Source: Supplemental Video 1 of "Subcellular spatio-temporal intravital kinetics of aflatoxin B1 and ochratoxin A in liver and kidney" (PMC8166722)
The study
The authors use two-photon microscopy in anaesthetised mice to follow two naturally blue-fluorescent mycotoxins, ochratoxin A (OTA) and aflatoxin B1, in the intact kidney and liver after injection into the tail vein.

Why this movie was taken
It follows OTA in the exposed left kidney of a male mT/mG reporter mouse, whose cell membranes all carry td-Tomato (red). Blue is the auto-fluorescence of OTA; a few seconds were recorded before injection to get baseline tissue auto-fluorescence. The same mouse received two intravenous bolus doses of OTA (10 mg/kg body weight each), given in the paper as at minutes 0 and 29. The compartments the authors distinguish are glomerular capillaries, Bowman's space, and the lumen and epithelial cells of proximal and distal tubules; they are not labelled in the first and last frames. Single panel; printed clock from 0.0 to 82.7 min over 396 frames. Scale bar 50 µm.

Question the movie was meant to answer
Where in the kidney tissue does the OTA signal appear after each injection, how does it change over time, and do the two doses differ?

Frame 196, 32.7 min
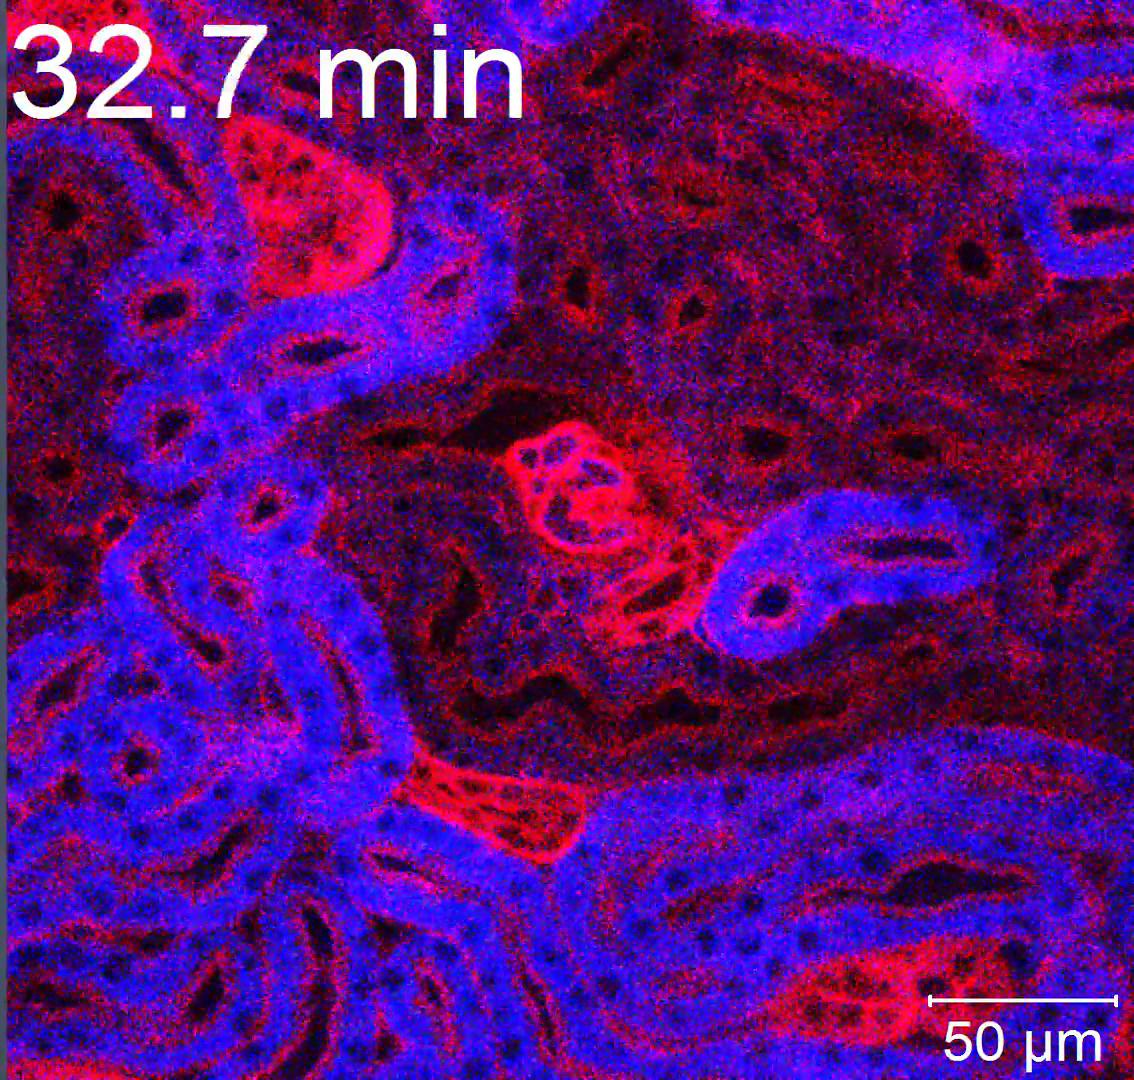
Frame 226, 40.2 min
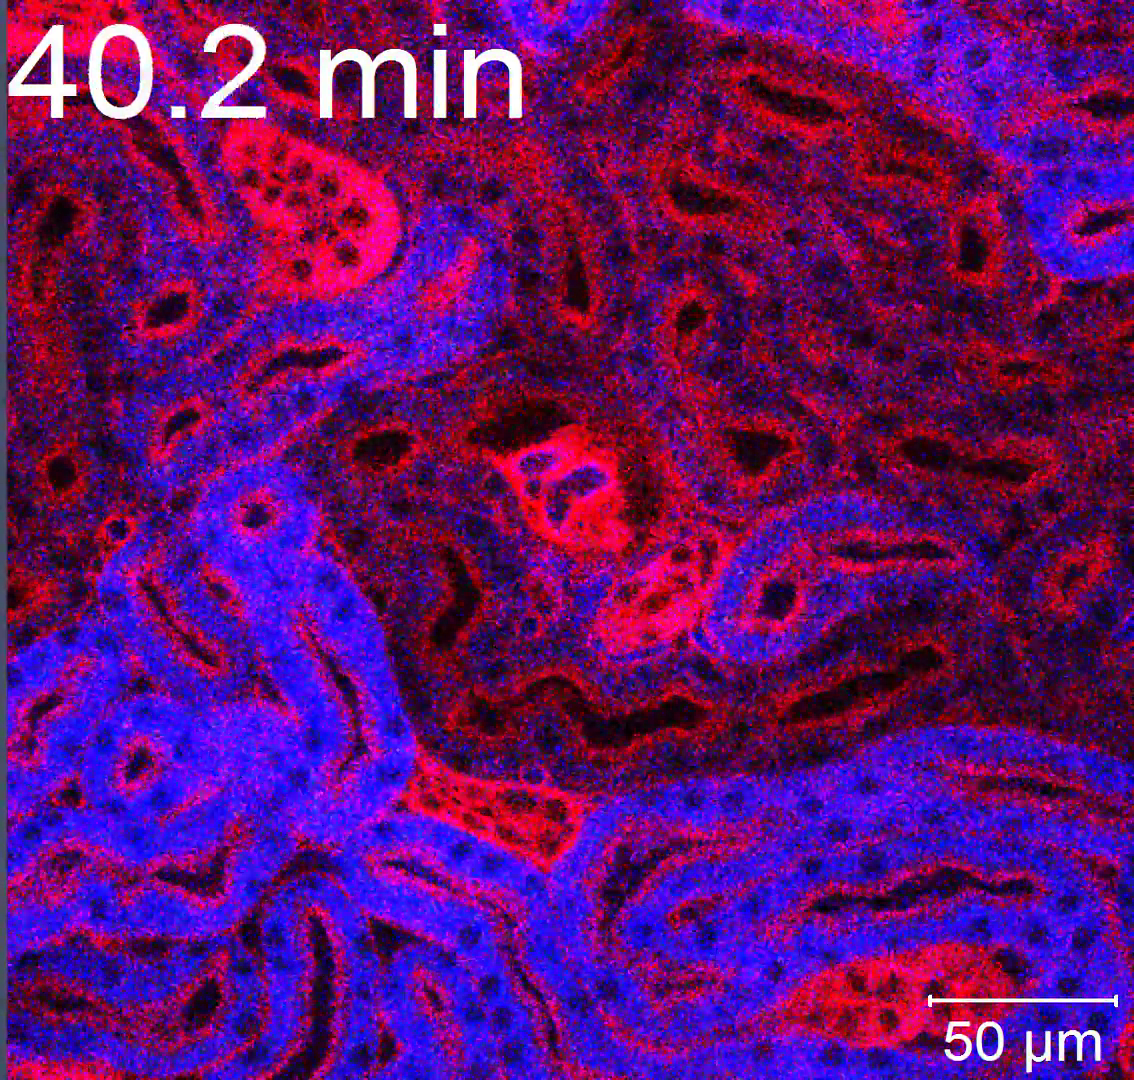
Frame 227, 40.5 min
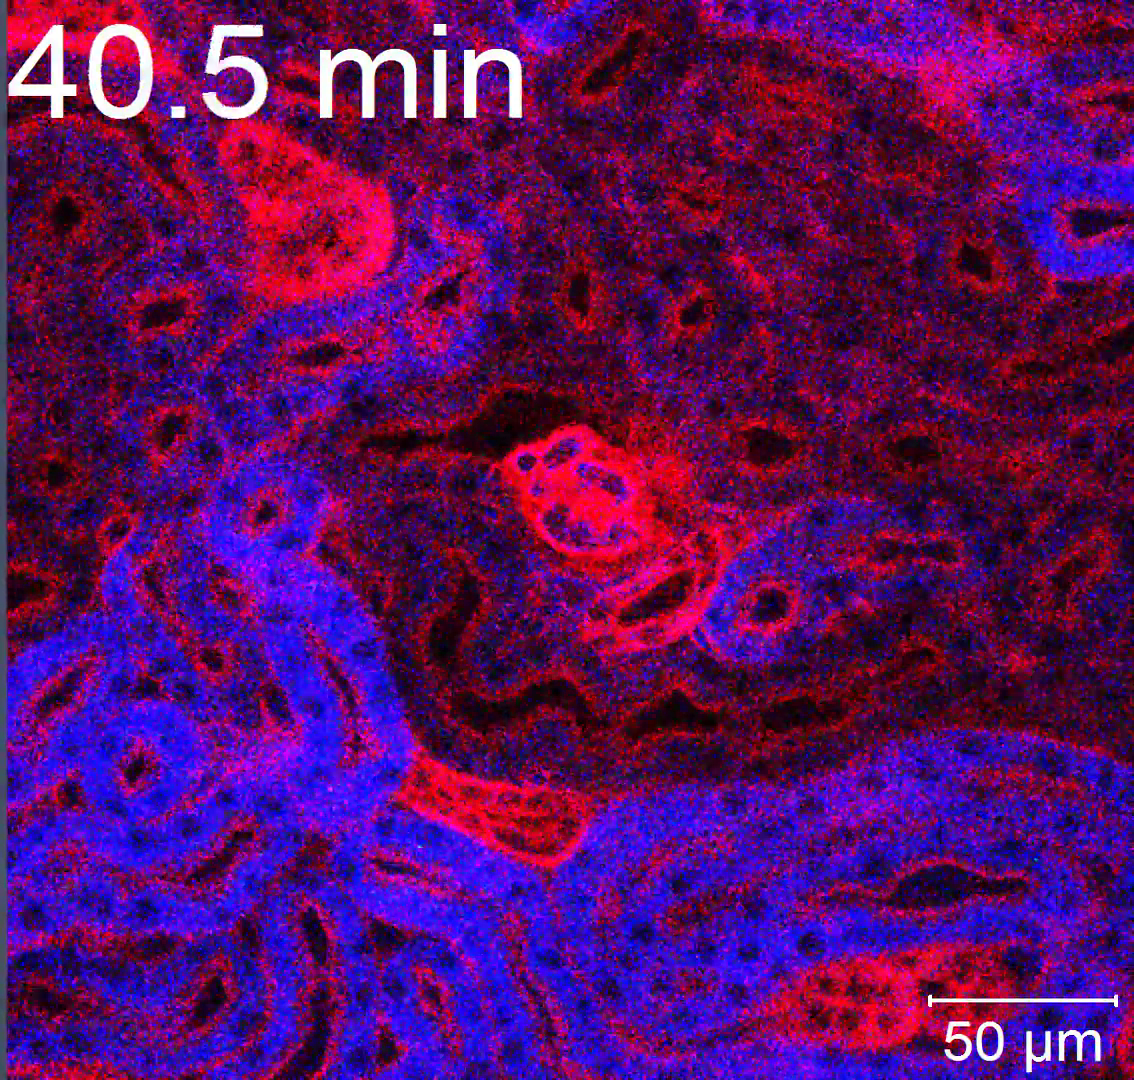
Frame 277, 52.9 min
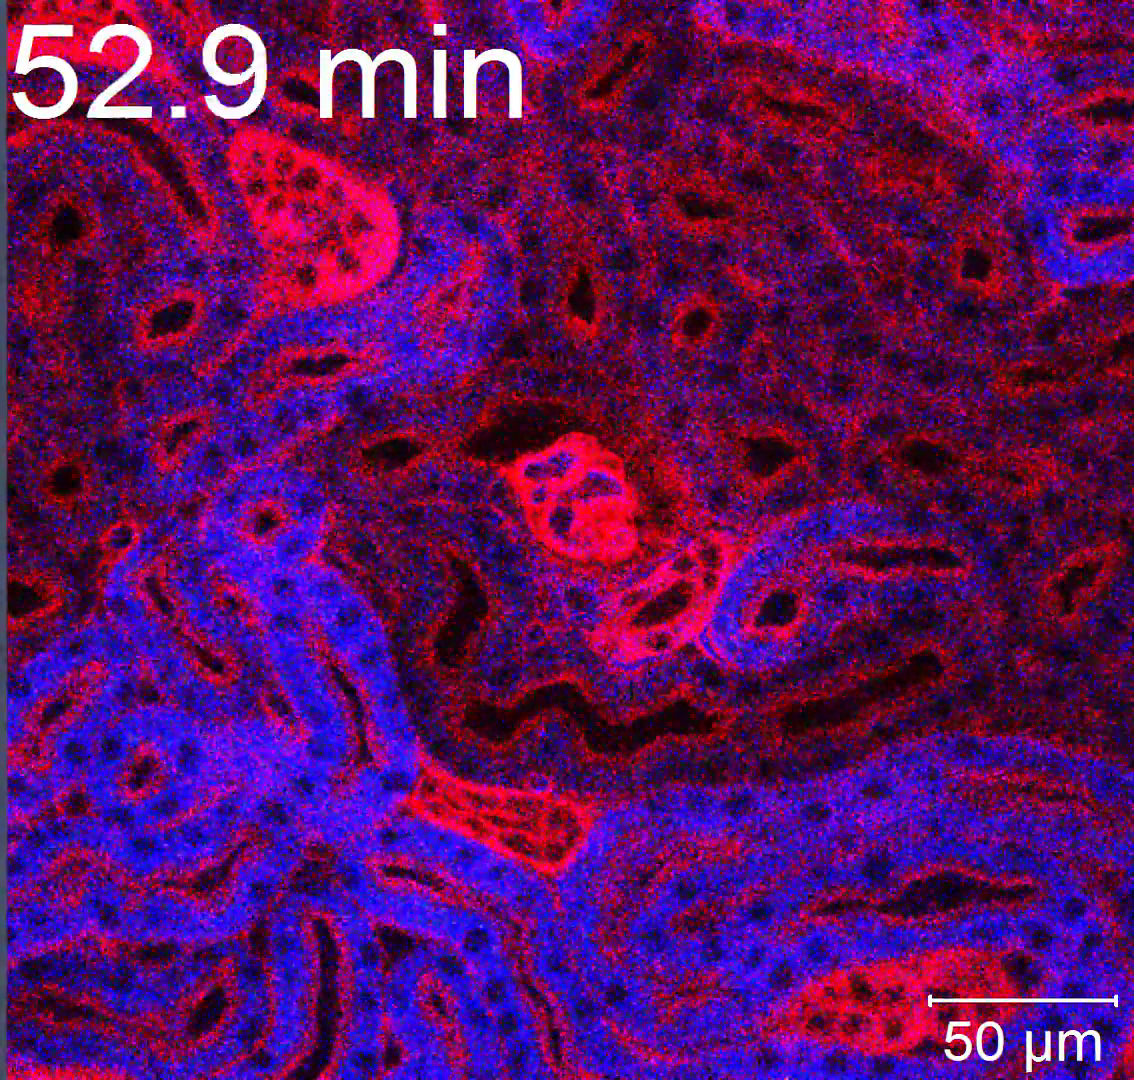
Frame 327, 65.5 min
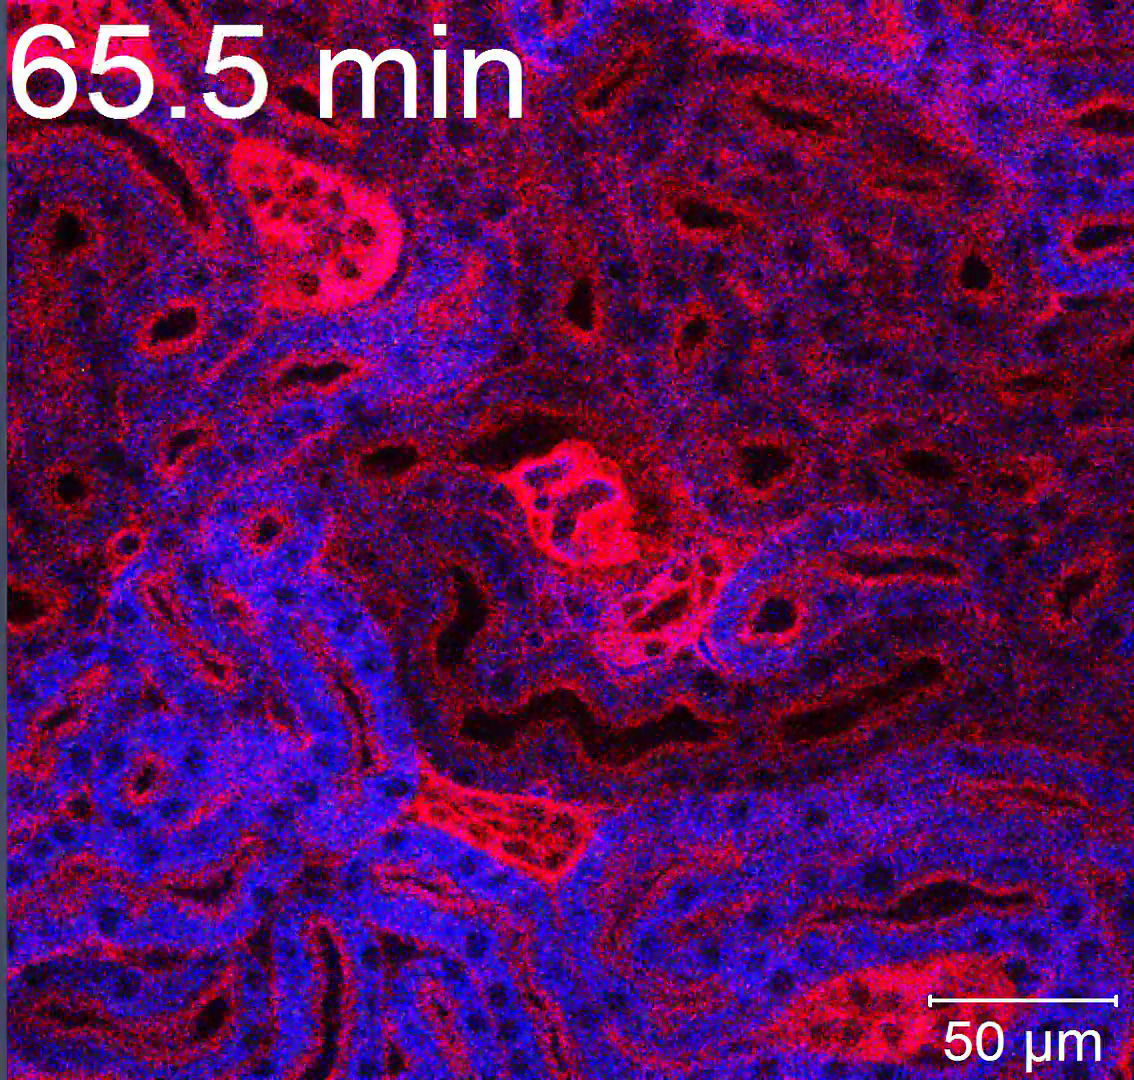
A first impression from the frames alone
The second equal dose is retained far longer than the first in the same cells. Seen: after dose one the slow coils are clearly fading by 8 min and near background by 21-25 min. After dose two they are still strong at 40-52 min and visible at 77 min. Known: OTA binds albumin very tightly and organic anion carriers saturate. Inference: simple first-order efflux predicts the same fractional loss rate whatever the peak, so either supply lasted longer (more free toxin), efflux saturated or export was impaired by the first exposure. The last option would mean that toxin exposure lengthens its own residence in the cell.

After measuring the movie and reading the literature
Second toxin dose lingers longer in kidney tubules
In one mouse, the same kidney tubule cells lost half of a first dose of the fluorescent toxin ochratoxin A in about 5 minutes but took about 40 minutes after an equal second dose, which the authors already report; the movie also shows these cells emptying within minutes near its end, so permanently blocked export is not a sufficient explanation.

Kidney tubule cells that take up ochratoxin A (OTA) cleared a first intravenous dose quickly and an equal second dose slowly. This is seen in 70 of 70 patches of accumulating epithelium, which are parts of a few tubules in one mouse: median half-fall 5.2 minutes, then 39.5. It is not simply a higher start, because at the same signal the cells lost toxin faster after dose one in 70 of 70 patches, median 9.8 against 1.1 units per minute. Clipping, drift and focus do not explain it.

It is not new. The source paper calls delayed clearance after dose two the most striking difference, plots it in Fig. 2E and suggests saturated basolateral export. No other movie repeats two OTA doses in kidney.

The cause is untested: nothing was blocked and free OTA was not measured. The clearest proxy for supply came out against my preferred reading. Capillary blue was raised at 33-40 minutes but back at its dose-one level by 60-76 minutes, while tubules stayed several-fold higher.

Two observations nevertheless argue against export that is simply blocked. First, where an early washout can be fitted after both doses, the rate constant is not lower after dose two in 23 of 24 patches, yet the floor is higher in 24 of 24. This covers the faster tubules; 46 of 70 patches, mainly the slow coils, gave no usable fit, and their slow start also suits saturation. Second, near 77 minutes 69 of 70 patches lost more than 40% of their blue in a few minutes, and all then partly refilled. The red image at that time matches the plane at 31-34 minutes, when the same tubules were bright, and glomerular blue rose. The paper plots this fall but does not discuss it. Its cause is unknown; a change in perfusion, anaesthesia or driving force could have opened an exit. Patches with lower signal fell slightly earlier (r = 0.43), which favours saturation a little.

I infer a balance in which entry continues while exit works, perhaps because two doses approach the binding capacity of plasma albumin. In later mice from the same group, low albumin gave a stronger and longer tubular signal, and in liver 20 mg/kg without an earlier dose also gave disproportionate retention. I give this about 40%, saturated export 25%, and lasting damage to export by dose one about 15%. The finding belongs to the paper; only the test of its mechanism is added.

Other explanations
1. Saturated export (the authors' choice), about 25%. For: higher peaks (70 of 70), slow near-linear fall, no fast phase in 46 of 70 patches, disproportionate liver retention at 20 mg/kg; patches at lower level began the final fall slightly earlier (r = 0.43). Against: if export depends only on cell level, equal levels should lose equally, yet dose 1 was faster in 70 of 70; 24 patches fall fast when high and slowly when low; human BCRP did not saturate in vitro. A signal not linear in concentration would weaken this test.
2. Lasting export damage by dose 1 (toxin lengthens its own stay), about 15%. For: history dependence at equal level. Against: washout constant not lower in 23 of 24 testable patches; late emptying. Not excluded in the other 46 patches.
3. Changed perfusion, anaesthesia or membrane driving force altering uptake and exit, about 15-20%. For: near-synchronous fall and refill; isoflurane is added beyond one hour. Against: retention starts directly after dose 2.
4. Optical artefact, below 5% for retention, about 10% as main cause of the 77 min fall. Against: matched plane at 31-34 min is bright, glomerular blue rises 33 to 48. For: red falls 8% and sharpness drops from 17.7 to 16.0.

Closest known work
Nearest: PMC8166722 (opened), the same movie, finding and a saturation reading. What is left as new is only the test of that reading: matched-level rates, washout constants and the late emptying.
PMC9525345 (opened): same group, single 5 mg/kg OTA in albumin-deficient mice; low albumin gives stronger, longer signal in 'tubules B'. Same link of retention to free fraction; no second dose.
PMC3153260 (passages): review; OAT1/3 entry, NPT4/MRP2 exit in proximal cells. No repeat-dose imaging.
PMC12655426 (passages): human OAT1/3 Km 2-2.6 µM; BCRP flux linear to 100 µM. In vitro.
Searches found no closer repeat-dose OTA imaging.

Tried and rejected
Focus or gain as cause of retention (rejected). Focus as cause of the 77 min fall (disfavoured by the matched plane). Clipping (rejected for the late slope). Purely level-dependent export (disfavoured). Mixed pixels in the fast tubule (three thirds agree). AFB1 kidney as pixel control (too weak). Plasma signal as proof of supply (came out against). First segmentation script failed and was replaced. Four degenerate patch fits discarded. Exponential fits to the final fall are poorly constrained (bottom 0.174±0.188). Pump-leak inputs in a check assume an efflux constant and are not used as evidence. My earlier 'ten to twenty times' is replaced by a median of 9.8 versus 1.1 units/min.

